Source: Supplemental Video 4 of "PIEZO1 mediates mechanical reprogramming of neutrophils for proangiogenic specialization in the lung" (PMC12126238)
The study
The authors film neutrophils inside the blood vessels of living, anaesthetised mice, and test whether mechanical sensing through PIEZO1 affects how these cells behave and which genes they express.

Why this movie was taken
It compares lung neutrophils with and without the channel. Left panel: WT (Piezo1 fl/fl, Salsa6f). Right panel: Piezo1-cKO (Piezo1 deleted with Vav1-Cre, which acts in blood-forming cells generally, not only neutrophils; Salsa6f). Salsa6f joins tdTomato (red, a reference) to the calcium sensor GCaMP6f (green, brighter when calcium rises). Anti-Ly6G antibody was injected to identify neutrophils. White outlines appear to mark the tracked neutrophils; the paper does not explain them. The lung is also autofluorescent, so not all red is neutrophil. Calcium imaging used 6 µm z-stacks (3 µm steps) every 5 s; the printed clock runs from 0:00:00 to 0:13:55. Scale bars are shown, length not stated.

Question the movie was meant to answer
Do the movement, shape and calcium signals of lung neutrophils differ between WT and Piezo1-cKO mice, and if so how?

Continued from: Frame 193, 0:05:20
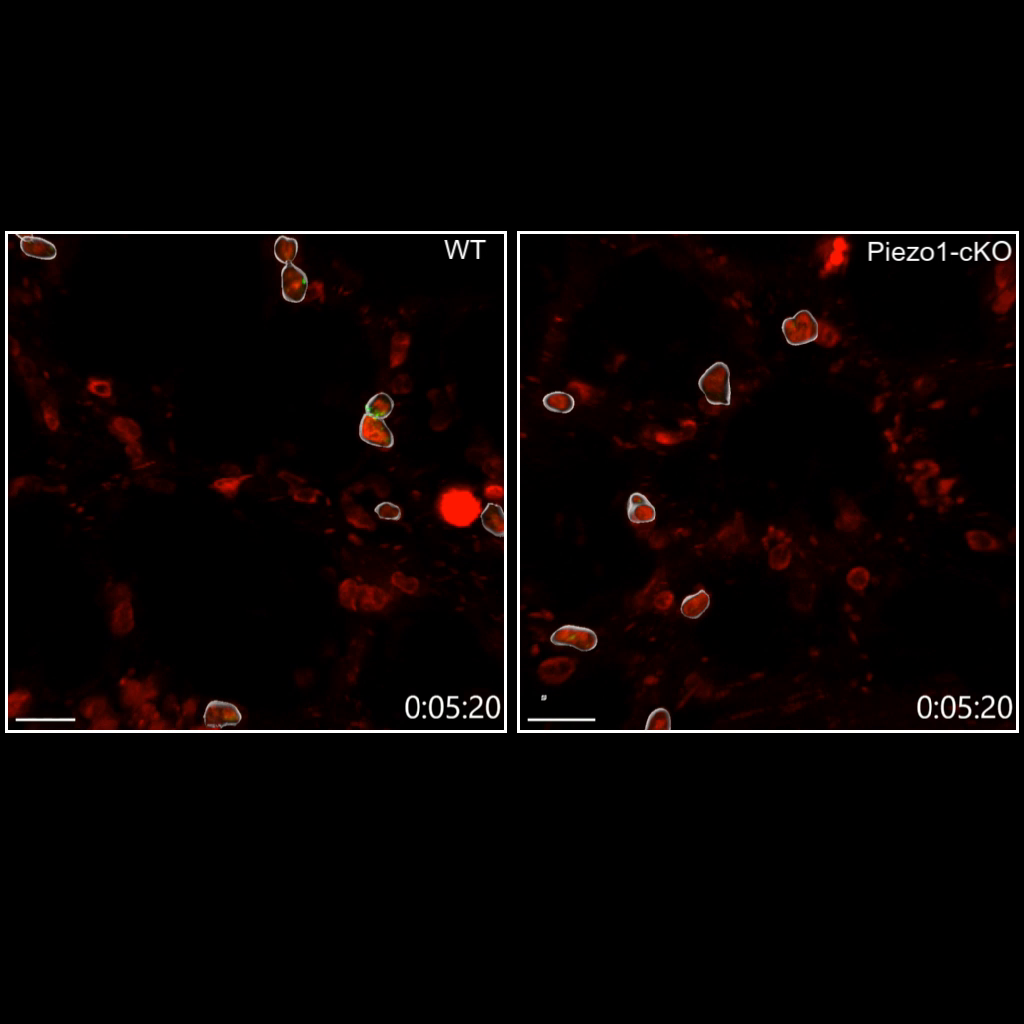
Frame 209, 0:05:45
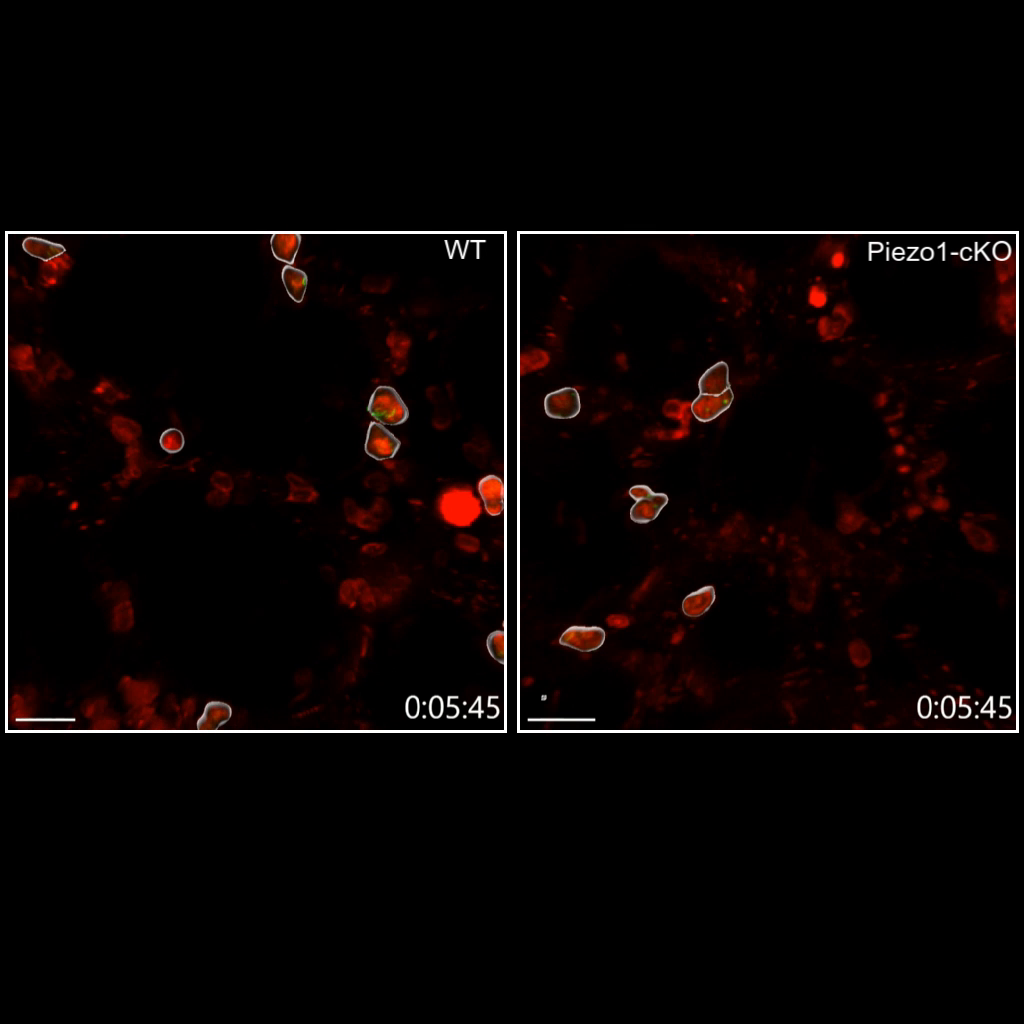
The WT mid-wall calcium signal does not need a neighbouring cell. The lower of the two abutting bodies is gone by 0:05:25, yet GCaMP6f-channel signal remains at the upper cell's lower end through 0:05:35, exactly where the band lay before. The cell's edge has moved to the signal, so this is not evidence for a rise polarised within the cell. A tight spot in the vessel or fluorescent wall tissue fits better. By 0:05:40 two more cells lodge against or near it, without strong calcium. The small lower WT cell bends, shifts along the wall, then leaves by 0:05:45.

Without PIEZO1, an arriving neutrophil appears near the wedge-shaped resident at 0:05:25, presses against it by 0:05:30 and stays, showing a small edge patch by 0:05:45. The left cell tapers, then broadens, but is missing for one scan; the central site also empties once, then holds a rounded, crescent-shaped and finally lobed cell. Surrounding tissue also changes unusually between scans up to 0:05:40, so excursions from the slice are plausible alongside rapid replacement. Deformation continues with weak, local signal.

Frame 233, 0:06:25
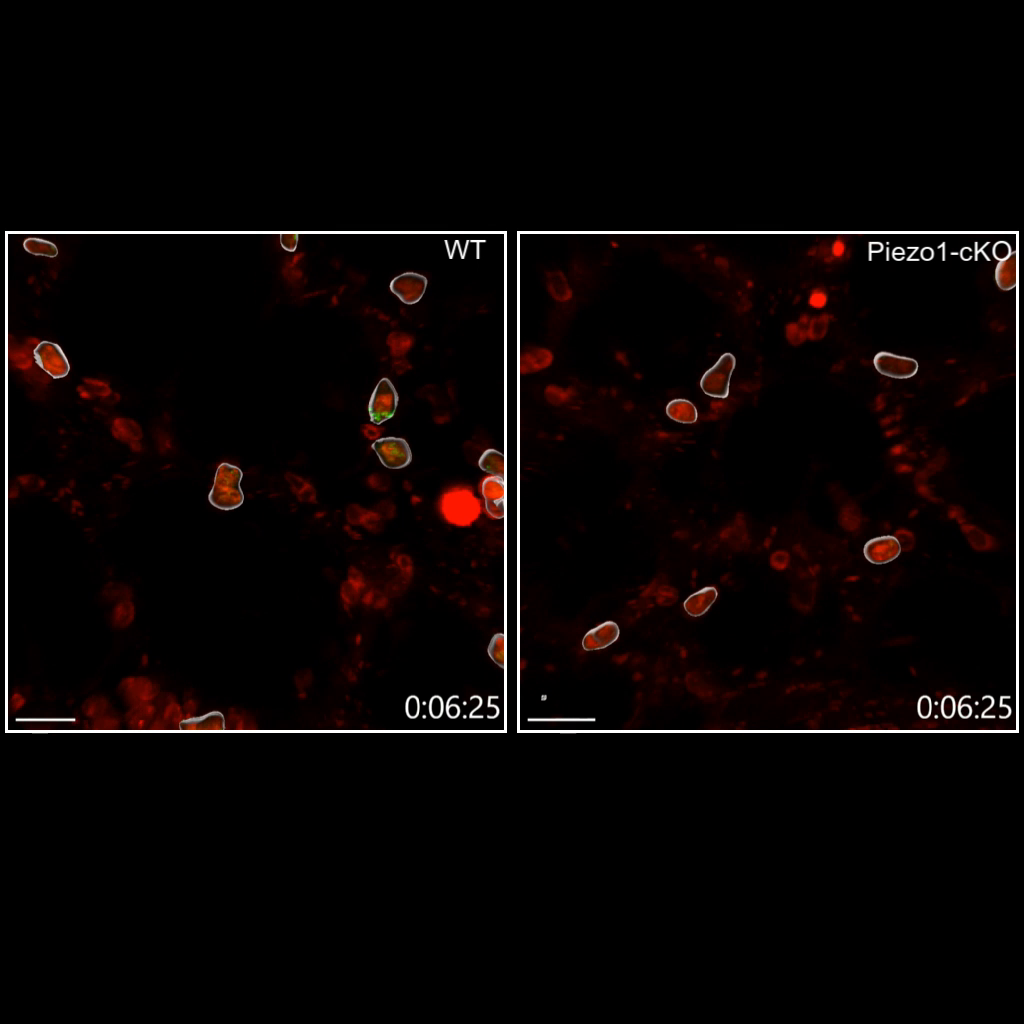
The long-lived WT calcium signal keeps its place in the wall while the mid-wall neutrophil reshapes over it. As the cell widens at 0:05:45 to 0:06:10 the band is seen farther across, and as the cell narrows by 0:06:20 the band comes to lie at its lower tip. Signal that appears wherever the outline reaches fits a source fixed in the vessel wall better than a polarised rise within one cell.

The neighbour shows specks from 0:06:05, then a diffuse rise at 0:06:20, with its GCaMP6f/tdTomato ratio up from about 0.34 to 0.58. That could be a cell-wide calcium rise, although its tdTomato dims and a replacement cell is possible. A left-side arrival has a bright patch at 0:06:10, at the same spot where another WT cell carried one at 0:01:40 to 0:02:40; the cell farther along at 0:06:20, possibly the same one, lacks it. A cell lodging by 0:06:10 in the central wall becomes hourglass-shaped with little signal.

Without PIEZO1, the pressed pair separates by 0:06:00 and the edge patch fades, while both cells stay nearby. The central cell, speckled at 0:05:50, leaves by 0:06:05. The lower-left resident bends, becomes waisted and creeps less than a cell length, without strong calcium.

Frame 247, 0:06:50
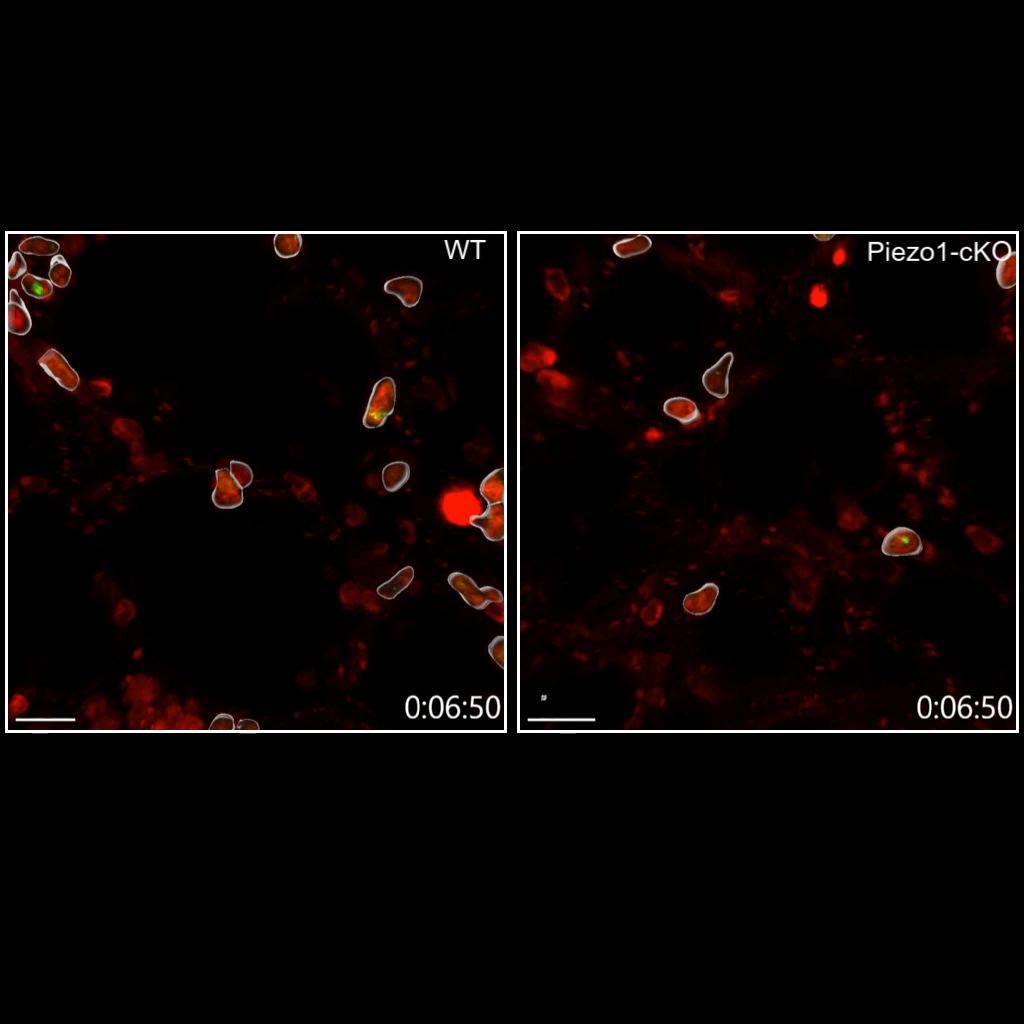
WT neutrophils slide over fixed signal sites. At the mid-wall, a tdTomato-rich lobe extends beyond the calcium zone by 0:06:30, so the signal that had lain at the cell's tip now crosses the body as a band, near a slight notch, through 0:06:50. The band has not moved in the tissue; the cell has pushed its contents past it, or a second cell has lodged against its tip. At the upper left, where cells accumulate, a sharp spot appears at 0:06:35, is lost at 0:06:40 as the body there changes shape, and returns by 0:06:45, again at the place where earlier WT cells showed it. A stationary site of calcium entry, or autofluorescent wall seen through the outlines, would fit both.

The mid-wall cell's neighbour shrinks and its diffuse signal fades over about 20 s, as a true cell-wide rise would. A lower-right arrival stretches into a waisted form with only a weak streak, so squeezing again does not guarantee a strong rise.

Without PIEZO1, the right-hand resident shifts by 0:06:30 and then shows a compact spot. The spot keeps its place as the cell broadens over it, so it too may belong to the wall, and it does not establish sustained calcium without the channel. The lower-left resident leaves by 0:06:45.

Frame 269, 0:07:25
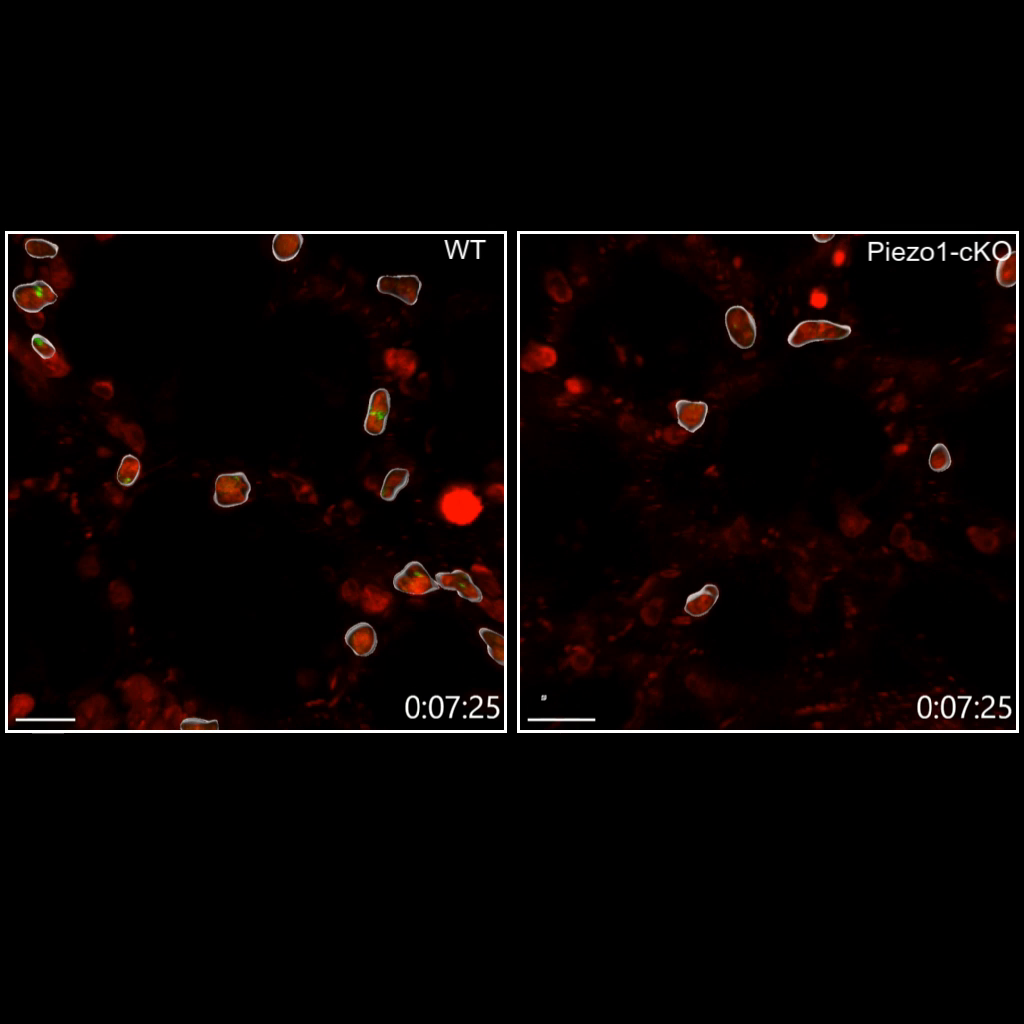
A WT neutrophil shows the strongest cell-wide calcium rise so far. The waisted lower-right cell goes from a weak streak to a diffuse GCaMP6f signal at 0:07:00, is raised end to end at 0:07:05, and is largely back by 0:07:10; its GCaMP6f/tdTomato ratio runs 0.36, 0.60, 0.86 and 0.43. Release from stores or a burst of entry, then rapid clearance, would fit. It was already stretched, so the trigger is not simply its shape. Its peak exceeds the earlier brief rises in Piezo1-cKO cells, near 0.5, as an added contribution from PIEZO1 could allow, but these are single cells.

The mid-wall cell elongates by 0:07:00, then shortens, so the band, unmoved in the tissue, goes from its lower end to mid-body. At the left wall, a small WT cell holds a sharp spot from 0:06:55, while several newcomers lodge, mostly with weaker signal.

Without PIEZO1, the spotted resident keeps its spot through 0:07:15. By 0:07:20 a smaller, spot-free cell lies just over a cell length farther along, either the same cell released or a replacement. The upper pair holds until 0:07:20; five seconds later the tapered cell is gone and two others lie beyond, a jump that suggests flow. No cell-wide rise appears there in this interval.

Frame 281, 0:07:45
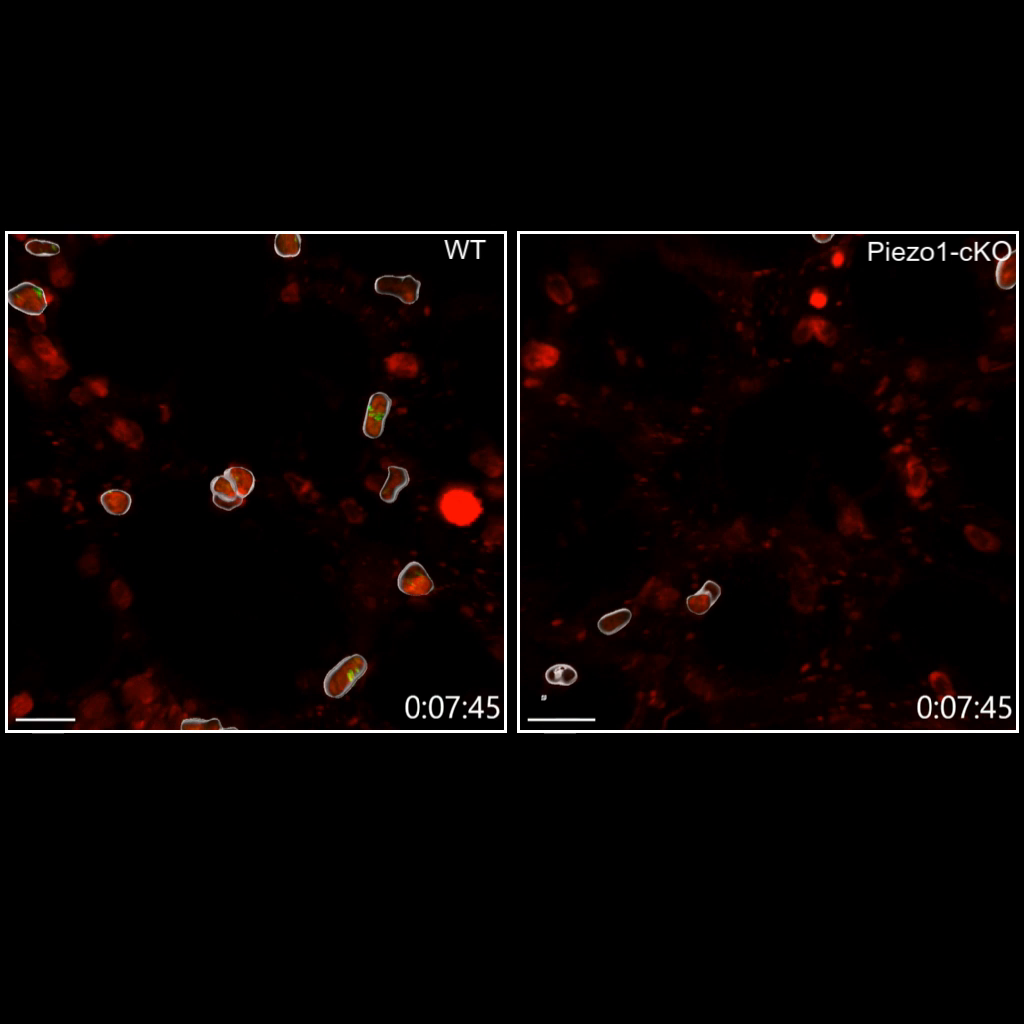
A WT neutrophil gains calcium signal as it advances. The rounded, spot-free lower-wall cell at 0:07:25 is stretched by 0:07:30, with GCaMP6f-channel signal at its leading tip. It moves about one cell length along the wall by 0:07:45, over several scans rather than in one hop, so either crawling or a slow squeeze is plausible. The signal stays at nearly the same place in the tissue while the body slides past, ending mid-cell, and it is the place where the lower WT neutrophil carried a similar row of dots until 0:01:50. Two cells minutes apart lighting at one spot fits a tight spot that PIEZO1 could sense, but equally fixed wall fluorescence showing through the outline. The mid-wall band also persists unmoved.

The waisted WT cell that had the cell-wide rise loses its streak at 0:07:30 and leaves by 0:07:35.

Without PIEZO1, an elongated arrival shows a strong patch at 0:07:30, but by 0:07:35 it and nearly all others are gone. The surrounding tissue is unchanged between those scans, so a surge of flow is likelier than a slice shift; one waisted resident holds. Two newcomers arrive by 0:07:45 without clear calcium.

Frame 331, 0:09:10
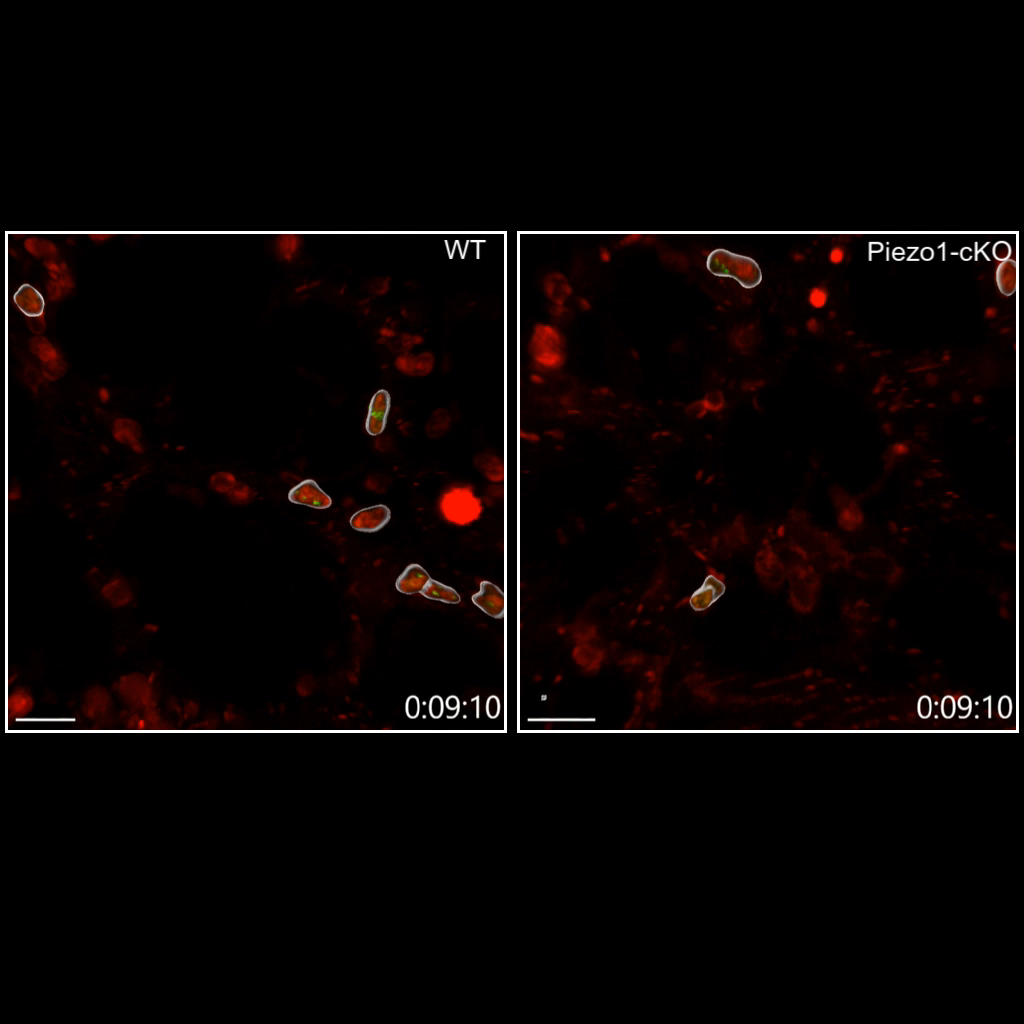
The lower Piezo1-cKO resident fires repeated cell-wide calcium rises. Its GCaMP6f/tdTomato ratio doubles from about 0.25 to 0.52 at 0:08:35, is nearly back at 0:08:40, and doubles again to 0.50 at 0:09:10. It stays put, waisted and nearly unchanged in outline, and a cell at this spot also flashed at 0:03:30. Brief rises therefore do not need PIEZO1 or a new squeeze; store release or other channels could drive them.

In WT, the mid-wall cell has its own cell-wide rise at 0:08:10 to 0:08:15, fading over the next scans to leave the fixed band. The lower-wall neutrophil slides on and loses its signal by 0:08:00, when its body has left the signal's place. Whether anything remains there cannot be judged, because the calcium channel is shown only inside outlines; both a tight spot and fixed wall fluorescence stay possible. The last cell of the central cluster carries a modest diffuse signal as it rounds and elongates, and is no longer outlined by 0:08:30.

A waisted Piezo1-cKO neutrophil lodged at the top from 0:08:20 keeps signal toward one end, but hardly moves, so cell and wall sources cannot be separated. WT cells still gather, three lining the lower-right wall, but clustering varies too much to credit to PIEZO1.

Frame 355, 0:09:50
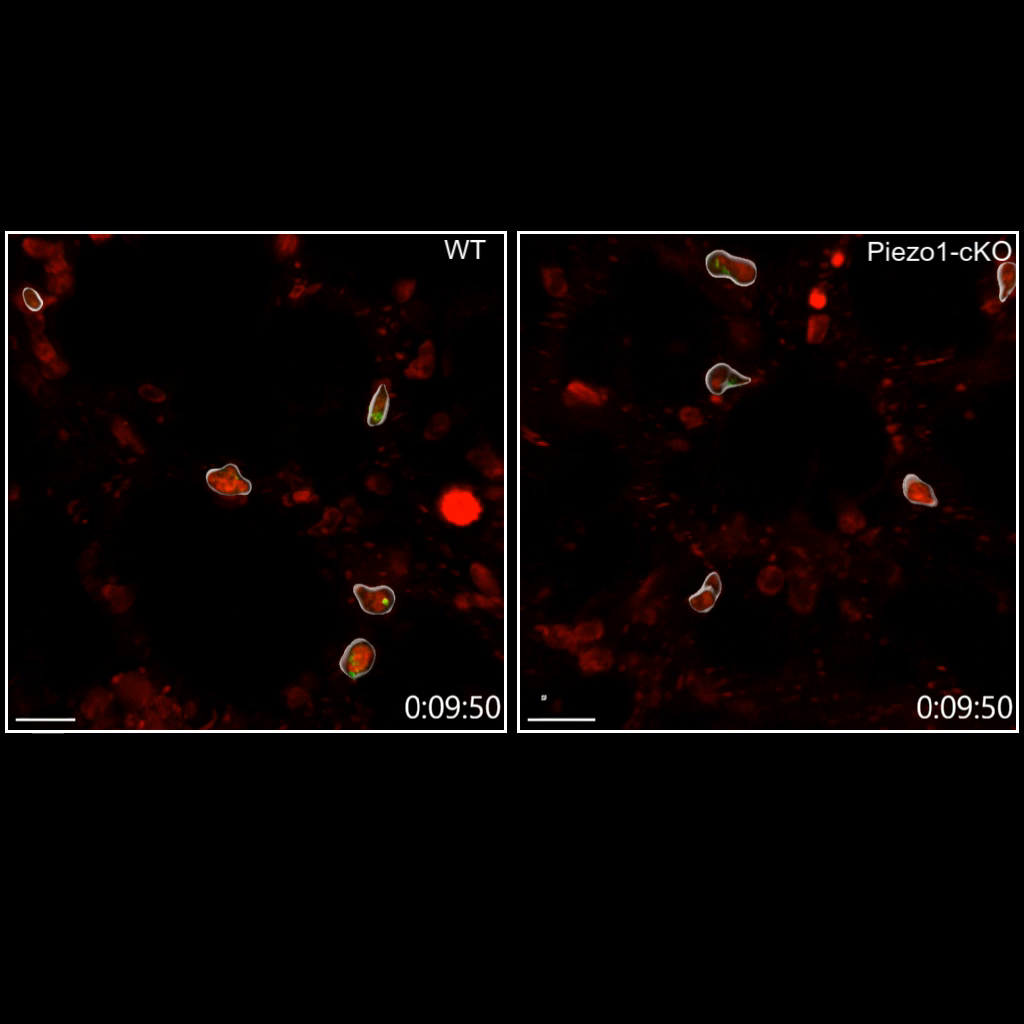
Neutrophils in both lungs change shape without a matching calcium rise, and local signals keep recurring at the same places. In WT, the central-wall and lower-right groups clear by 0:09:20, leaving one bent cell at the right edge, as a small tailed neutrophil and a large round one lodge lower down. The surrounding tissue looks unchanged, so redirected flow is likelier than a slice shift. The round cell carries spots despite no obvious constriction, close to where two earlier lower-wall cells showed them, and briefly extends a small protrusion at 0:09:40. Its smaller neighbour loses its tail, then broadens and gains a sharp spot by 0:09:50, where a small WT cell had one from 0:04:40. The mid-wall cell tapers at its upper end and shifts, so the unmoved band comes to lie nearer its lower end. Recurrence in successive cells points to fixed tight spots or fluorescent wall tissue rather than to each cell's shape.

Without PIEZO1, the lower resident's cell-wide rise fades by 0:09:20 without it leaving or losing its waist. The top resident keeps its one-sided signal. A newcomer at 0:09:50 has weak signal where its body narrows into a tail; one scan cannot say whether constriction caused it.

